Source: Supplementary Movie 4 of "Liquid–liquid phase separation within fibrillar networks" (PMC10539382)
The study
The authors condense decane oil droplets inside agarose gels, a cell-free synthetic analog of biomolecular condensates in the fibrillar networks of the cell, and study how condensates and network act on each other. Gels loaded with 4% v/v decane in ethanol are soaked in water; as water replaces ethanol, decane becomes less soluble and separates into oil-rich condensates.

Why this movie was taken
It is the full field of view, at later times, of the recording from which a single-condensate example was cropped; Supplementary Movie 3 covers the earlier part. The gel is 0.8% w/w agarose, mesh size about 1.3 µm. Three panels show the same field: left, decane labelled with a hydrophobic dye (red, confocal); middle, fluorescein-derivative (DTAF)-labelled agarose (green, confocal); right, bright-field. 60× oil-immersion lens. The printed clock runs from 560 to 2576 s; playback is 6.66 times faster than Movie 3. Scale bar 10 µm. No living cells are present.

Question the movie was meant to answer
What happens, if anything, to the shape, size and position of the condensates and to the surrounding agarose network as solvent exchange continues?

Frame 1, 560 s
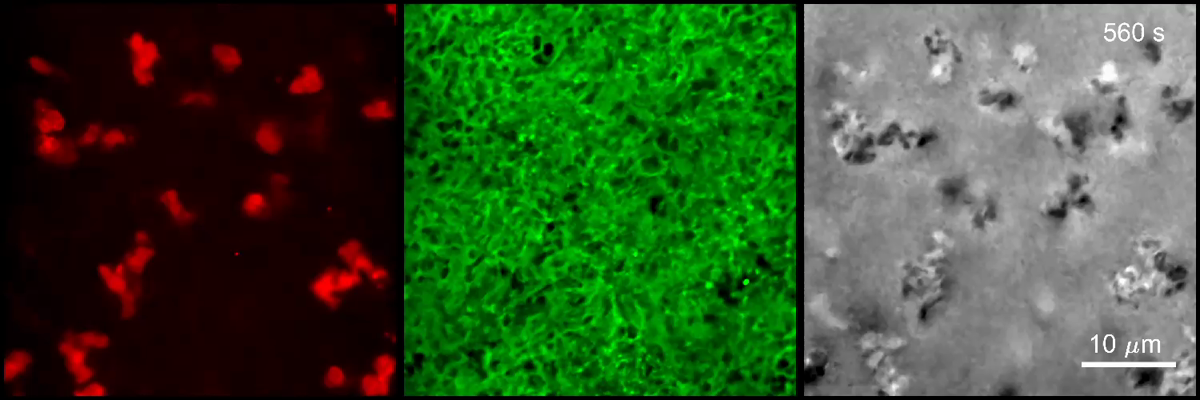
This is a cell-free model of a condensate inside a fibrillar scaffold such as cytoskeleton or chromatin. The agarose fibres form an elastic mesh with pores of about 1.3 µm, filled by an ethanol–water mixture. As water replaces ethanol, decane loses solubility and separates into oil-rich condensates. Interfacial tension, which should rise as ethanol leaves, favours compact spheres; the fibres resist, so a drop larger than a pore must either thread between them or push them aside and open a cavity. The movie tests which of these wins as exchange continues, and whether the network is altered or the condensates move.

At 560 s, phase separation is well advanced and the oil is far from spherical. Dyed decane forms lobed, branched bodies several micrometres across, spanning multiple pores, and bright-field shows their knobbly, pore-scale outlines. This suggests that oil has invaded neighbouring pores, with the mesh shaping and probably pinning its surface. The labelled agarose remains a largely continuous meshwork, but small fibre-poor gaps coincide with some condensates, so local exclusion may have begun there; pre-existing large pores that oil filled preferentially are an alternative. One confocal plane cannot show how these bodies connect in depth.

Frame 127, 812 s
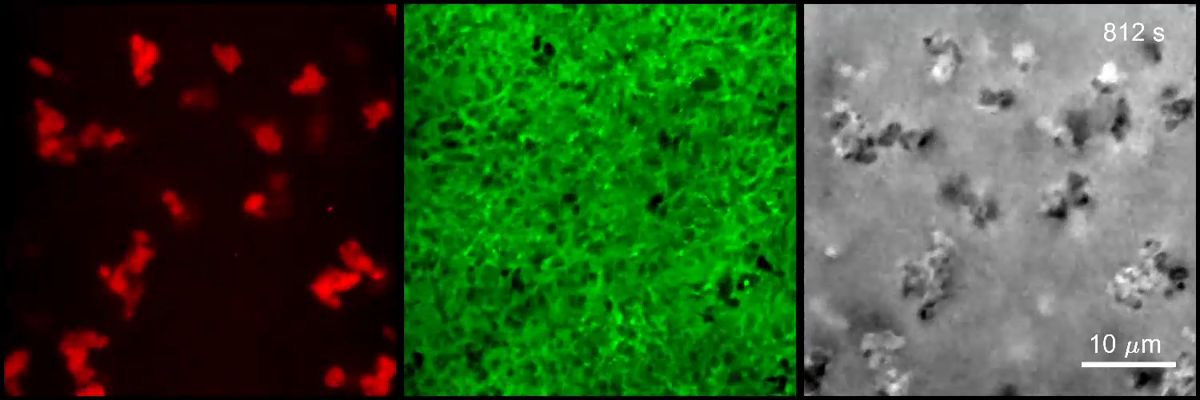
Most condensates are held in a mechanical standoff, but the mesh still lets oil advance in single jumps. Between 628 and 632 s the condensate at the right edge sends a new lobe, about one pore wide, into the neighbouring mesh; it appears in both dye and bright-field and persists. Oil held back at a narrow pore throat probably pushed through once capillary pressure exceeded what the fibres could resist. The other large bodies keep their places and lobed outlines for about 250 s, with no merging or rounding.

A free, micrometre-sized decane drop has such low viscosity that interfacial tension should round it in far less than a second. This persistence therefore supports pinning by agarose fibres rather than slow relaxation. Neither dissolution nor strong growth is evident, so most of the decane has probably already separated.

The network responds little. Gaps persist at several oil bodies without clear growth, including the one of about 1.7–2 µm at the large lower-right condensate. The mesh between condensates largely keeps its fibre pattern, so no wide remodelling or collapse is apparent.

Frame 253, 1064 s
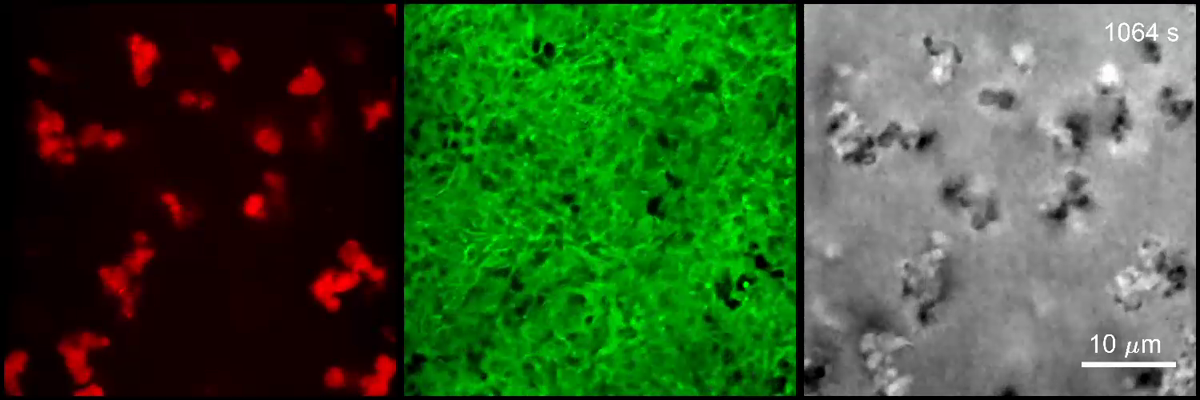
The standoff between interfacial tension and mesh elasticity holds for another 250 s: the decane bodies keep their positions and overall lobed forms, and none rounds up, merges or disappears. Continued solvent exchange has therefore not yet given the oil enough capillary drive to escape the fibres visibly. Some outlines, notably that of the lower-left body, lose their finest knobs in bright-field, so oil may be leaving the smallest pores, although a change of focus could soften them too.

The clearest local change is at the right-of-centre condensate, where the faint oil lobe beside the main body brightens from about 900 s and a second agarose-free gap becomes distinct there. Matching oil and gap are what local fibre exclusion predicts, so the oil could be opening that pore. However, the small body near the top centre sharpens into two lobes over the same period, and the background mesh pattern shifts slightly with them, so a slow change of focal plane is the likelier cause.

Gaps at the larger condensates persist and the mesh between them is not progressively remodelled, which supports lasting but local exclusion of agarose by oil.

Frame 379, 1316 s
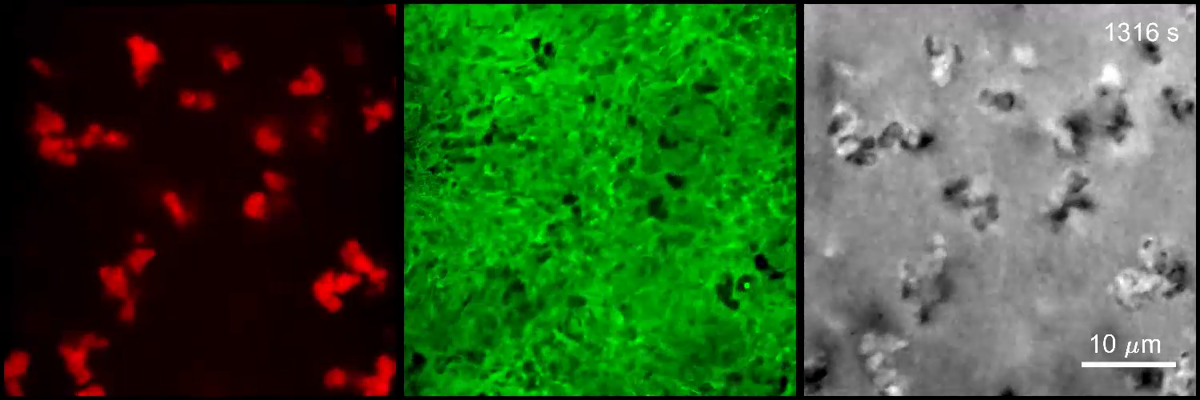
The decane condensates stay arrested in the agarose mesh: over another 250 s each keeps its position and lobed form, and none merges, rounds up or shrinks away. The elastic network still appears to balance interfacial tension, with the fibres probably pinning the oil at the pore scale.

The right-of-centre condensate shows that oil and fibre-free space belong together. Its side lobe brightens and its gap deepens until about 1200 s, then both hold steady apart from brief flickers in which more oil signal goes with a darker gap. The flickers suggest small focal jitter across an oil-filled cavity, and the slow rise fits focal drift through that cavity as well as pore opening. The main gap beside it measures about 2 µm and hardly changes.

Near the left-hand condensate, small gaps appear joined, then separate again, so lasting fibre rupture or pore fusion is not shown. The gaps at the lower-right condensate persist at about 2.3 µm, with a bright agarose spot still among them, perhaps a bundle caught between lobes. Exclusion therefore remains local, without visible network collapse.

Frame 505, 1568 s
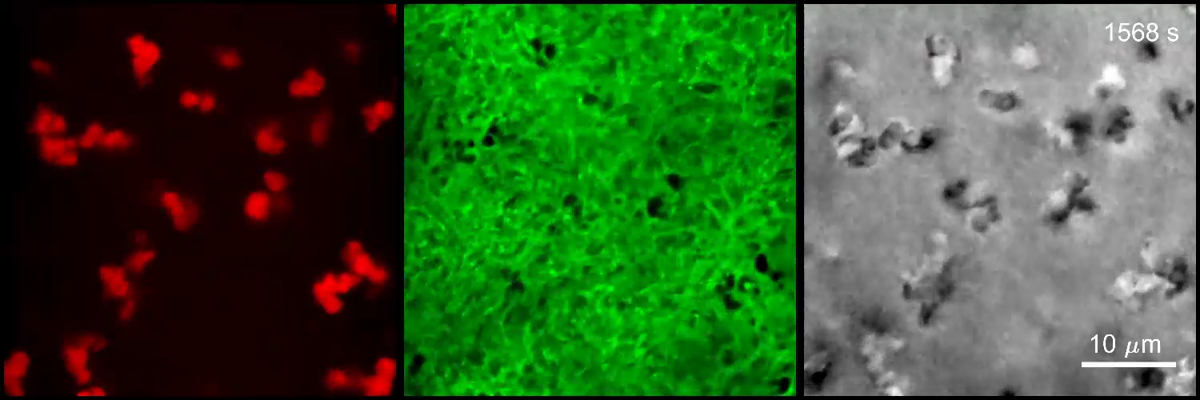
The decane condensates remain arrested: for another 250 s each holds its position and general lobed form, and none merges, rounds up as a whole or vanishes. Oil is not visibly breaking out of the mesh, as expected if agarose fibres pin its surface and the elastic network blocks coalescence. Bright-field outlines of the lower-left and lower-right bodies look smoother and less knobbly than in the early frames, which could mean slow withdrawal from the smallest pores before any large release, though slow focal drift may contribute.

At the left-hand condensate, agarose-free gaps darken again and end as a cluster of small, rounded holes beside the oil lobes, consistent with oil occupying several neighbouring pores separated by agarose strands. The main gap at the lower-right condensate keeps its width of about 2.4 µm, and the bright agarose spot persists beside it. The larger gap at the right-of-centre condensate widens slightly, from about 2.0 to 2.2 µm, while its smaller companion stays constant. Local exclusion is therefore lasting, with at most slow opening at individual sites and no network-wide change.

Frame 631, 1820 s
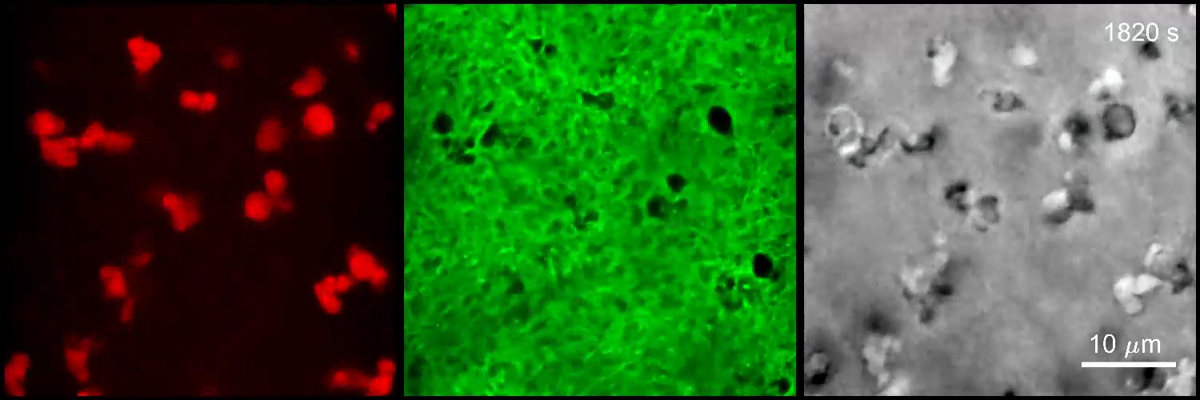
The arrest breaks locally: individual condensates now snap into rounder shapes and open agarose-free cavities, while most others stay lobed and pinned. The upper lobe of the left-hand condensate rounds first, its cavity emerging by about 1696 s and distinct by 1736 s. Between 1736 and 1776 s the dim, irregular oil body at upper right becomes a bright, compact drop in a matching hole about 2.5 µm across, roughly twice the mesh size. Part of the lower-right condensate thickens by 1820 s as its gap enlarges and rounds.

Interfacial tension, probably rising as ethanol leaves, may have exceeded what the confining strands could bear; their rupture would let oil retract from nearby pores into one drop. Fibre breakage itself is not resolved, and strands might only be pushed aside. A focal shift alone explains this poorly, because all three channels agree, the cavities persist and neighbouring drops barely change. The earlier standoff was therefore metastable rather than a lasting balance.

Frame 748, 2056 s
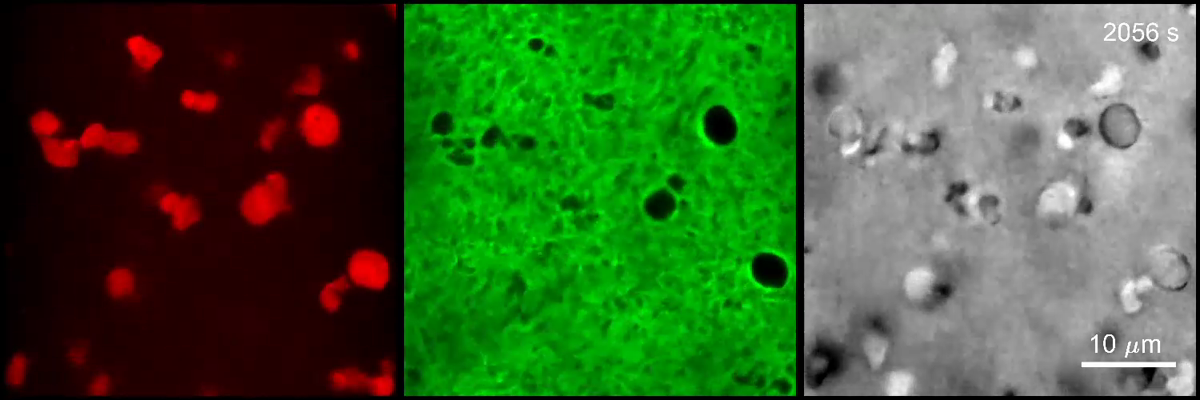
More decane bodies now escape pinning in abrupt, local steps, most within about 4–12 s, and oil appears to drain from pore-sized branches into larger cavities. Near the lower edge, a lobed condensate loses its lower branches between 1844 and 1852 s as a compact drop forms beside it. The rounded upper-right drop enlarges at 1920–1928 s just as the dim lobe beside it thins. The lower-right condensate swells into a compact drop at about 1984–1992 s while its neighbouring branch shortens, and the irregular lower-left body loses its tail and becomes one round drop by 2008 s. The right-of-centre cavity widens from about 2.4 to 3 µm, although side lobes remain. Between 2040 and 2056 s the right-edge condensate vanishes from both dye and bright-field, probably drawn into oil beyond the field.

The largest cavities reach about 3.7 µm, nearly three mesh sizes. Oil squeezed in narrow pores has higher capillary pressure than oil in a wide cavity, so one yielding strand could trigger rapid flow through connected pores. The simultaneous gains and losses support transfer, though out-of-plane oil may contribute.

By 2056 s agarose rims about 20% brighter border the largest holes, suggesting displaced fibres are compacted there; an optical edge effect is possible. Elsewhere lobed drops and the mesh persist, so yielding depends on local confinement.

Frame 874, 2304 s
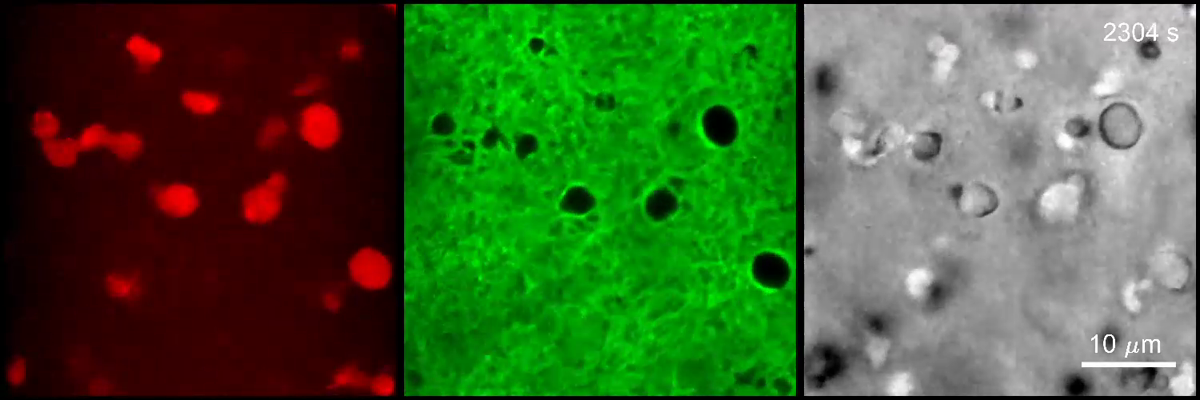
The central decane condensate now escapes pinning, over about two and a half minutes and in several steps rather than one snap. It is still lobed at 2136 s; a compact agarose-free hole is opening by about 2155 s, and the oil then draws in its lower lobe, most abruptly near 2260 s, giving a nearly round drop in a cavity of about 3 µm by 2304 s. Intermediate shapes suggest that several confining strands gave way or slid aside in sequence, each letting interfacial tension pull oil from another pore. A modest brighter agarose rim forms as this hole opens, favouring local fibre compaction.

The right-of-centre drop loses one side lobe by 2096 s yet keeps another, so unpinning can be partial. The rightmost member of the left-hand cluster also rounds, its gap widening from about 1.9 to 2.3 µm. The two largest drops change little, so they may have reached a new elastic balance.

The lower-left body dims in the dye channel but stays one compact drop in bright-field. Its earlier rounding therefore stands, and the confocal plane has probably drifted off it rather than the drop losing oil.

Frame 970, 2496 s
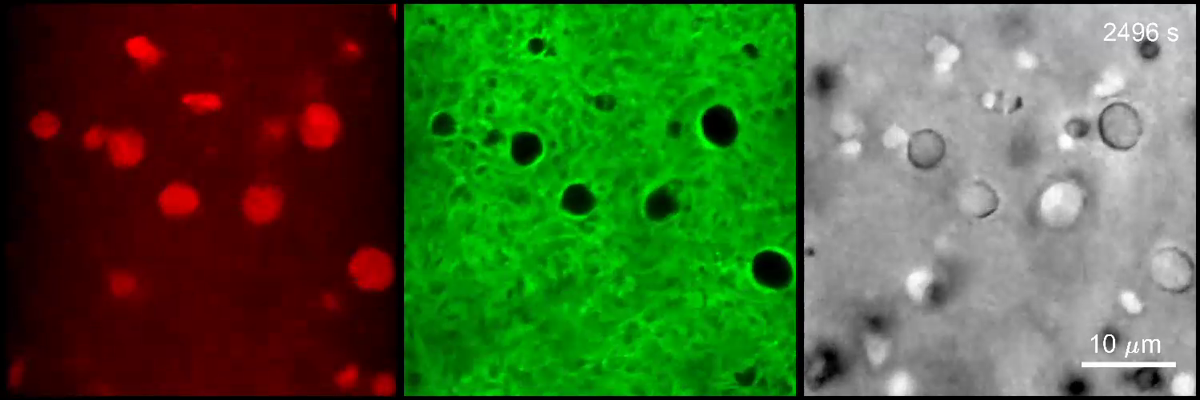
The left-hand decane cluster coarsens by draining one pore-sized lobe into another through a connected oil thread. Its upper drop separates from the lower lobe at about 2352–2360 s. The rightmost drop swells stepwise from 2304 s while the lower lobe shrinks and its neck thins; between 2444 and 2448 s the lobe and its thread disappear together, leaving a compact drop in a cavity of about 3.2 µm, formerly about 2.3 µm, with a small lobe still attached. The visible bridge favours capillary-driven flow over molecular diffusion between separate drops. Bright-field still shows a small body near the drained site, so some oil may remain out of plane.

The agarose gaps beneath the drained lobe largely disappear as the oil leaves. Fibres there probably spring back, suggesting that local deformation was partly elastic, while a bright rim surrounds the widened cavity.

The right-of-centre drop absorbs its last side lobe at about 2412 s and becomes round, and its small side gap fades too. At the lower-right drop, the oil neck to its neighbouring branch is lost by about 2472 s as the cavity widens from about 3.7 to 3.95 µm, so even a large, apparently balanced drop can still take up connected oil. The lobed bodies near the top remain pinned.

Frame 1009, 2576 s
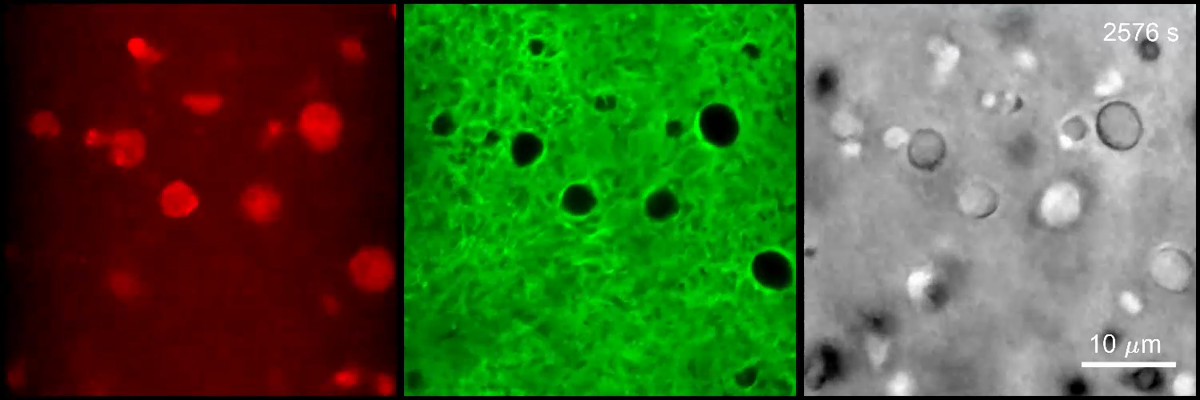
The system has largely settled into a mixed state: most rounded decane drops sit in cavities of steady size with bright rims at the widest, while the lobed bodies near the top remain pinned. There is no rebound or network-wide change, so capillary stress and mesh elasticity appear nearly balanced again, but only until another strand yields.

One late step still occurs beside the upper-right drop. Its small satellite becomes a compact, outlined sphere in bright-field between 2516 and 2520 s and stays so, while its agarose gap becomes clearer. Over the same half-minute the large drop's cavity widens from about 3.9 to 4.15 µm, whereas the other large holes do not change. This fits another local unpinning, in which the satellite rounds and the large drop probably takes up connected oil; no bridge is visible, so that oil may lie out of plane, and the two drops do not fuse.

In the left-hand cluster, a faint oil link between the small lobe and its large neighbour still appears in some frames, so that pair may not be finished. The lower-left body's dye signal fluctuates while its bright-field form holds, favouring focal change over oil loss.

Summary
In this cell-free model, decane separates from an ethanol–water mixture inside an elastic agarose mesh. Interfacial tension favours round drops, while fibres confine and probably pin the oil. From 560 to about 1,570 s the mesh prevailed: lobed, multi-pore condensates kept their places and general shapes, with small agarose gaps beside some of them. One exception was a condensate that jumped a lobe into the mesh at about 632 s. From about 1,700 s pinning failed locally, often within 4–12 s. The left-hand condensate's upper lobe rounded by 1736 s, the upper-right body at 1748–1756 s and again at 1920–1928 s, the lower-right condensate at 1984–1992 s and the central one stepwise over about 2150–2330 s. Oil was drawn from pore-sized branches into compact drops in agarose-free cavities of up to about 4.2 µm, roughly three meshes wide. The left-hand cluster drained one lobe into its neighbour by 2448 s. By 2576 s most rounded drops sat in stable cavities while bodies near the top stayed lobed. Rising interfacial tension as ethanol leaves is the likely drive; ethanol lowers oil–water tension in other emulsions [PMC7004119], but tension was not measured here.

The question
Many condensates change from branched, mesh-permeating bodies into compact, rounder drops that exclude agarose. Retained drops enlarge in the focal plane, partly by absorbing connected lobes, while remaining near their original sites. The network opens cavities locally but does not collapse elsewhere. The movie answers this clearly for shape and local exclusion: compare 1064 s (lobed), 1820 s (first cavities), 2304 s and 2576 s (round drops in matching holes). It answers only partly for size, because one plane cannot give volume and that plane drifts slowly through the gel: the fine mesh pattern changes gradually, so slow dimming is not proof of oil loss, although no focal jump accompanies the abrupt steps. This full-field view does not resolve whether fibres break, slide or bend; the authors' caption to the cropped version describes network deformation and fracture.

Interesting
1. Neighbouring condensates yield at different times, abruptly or over minutes, and some never do. Local strand arrangement may set a yield threshold. In cells, large stress granules conform to irregular gaps in the microtubule network [PMC9106579], and simulations suggest that chromatin holds nucleoli in a metastable multi-droplet state [PMC8613291]. The staggered timing is clear, the cause uncertain. Test by varying agarose stiffness and crosslinking, with fast three-dimensional imaging.

2. Drops gain oil in the same seconds that a neighbouring lobe or neck is lost: upper right at 1924 s, lower right at about 1988 s and again by 2472 s, and the left-hand cluster by 2448 s, where agarose gaps beneath the drained lobe also largely disappear. This suggests capillary flow through connected pores, with partly elastic mesh recovery. Confidence is good for paired timing and moderate for recovery, since the focal plane drifts. Test with volumetric imaging, photobleaching of one lobe and tracer beads on fibres.

3. Agarose rims about 10–20% brighter than the mesh form as several wide cavities open and persist to 2576 s, but the right-of-centre cavity of about 3.2 µm has almost none. Displaced fibres may be compacted into a shell that limits further growth or coalescence, as might happen around nuclear condensates. Confidence is low to moderate, because refraction by the oil or the depth of the section could alter the edge. Test by refractive-index matching, electron microscopy and removing the oil to see whether rims relax.

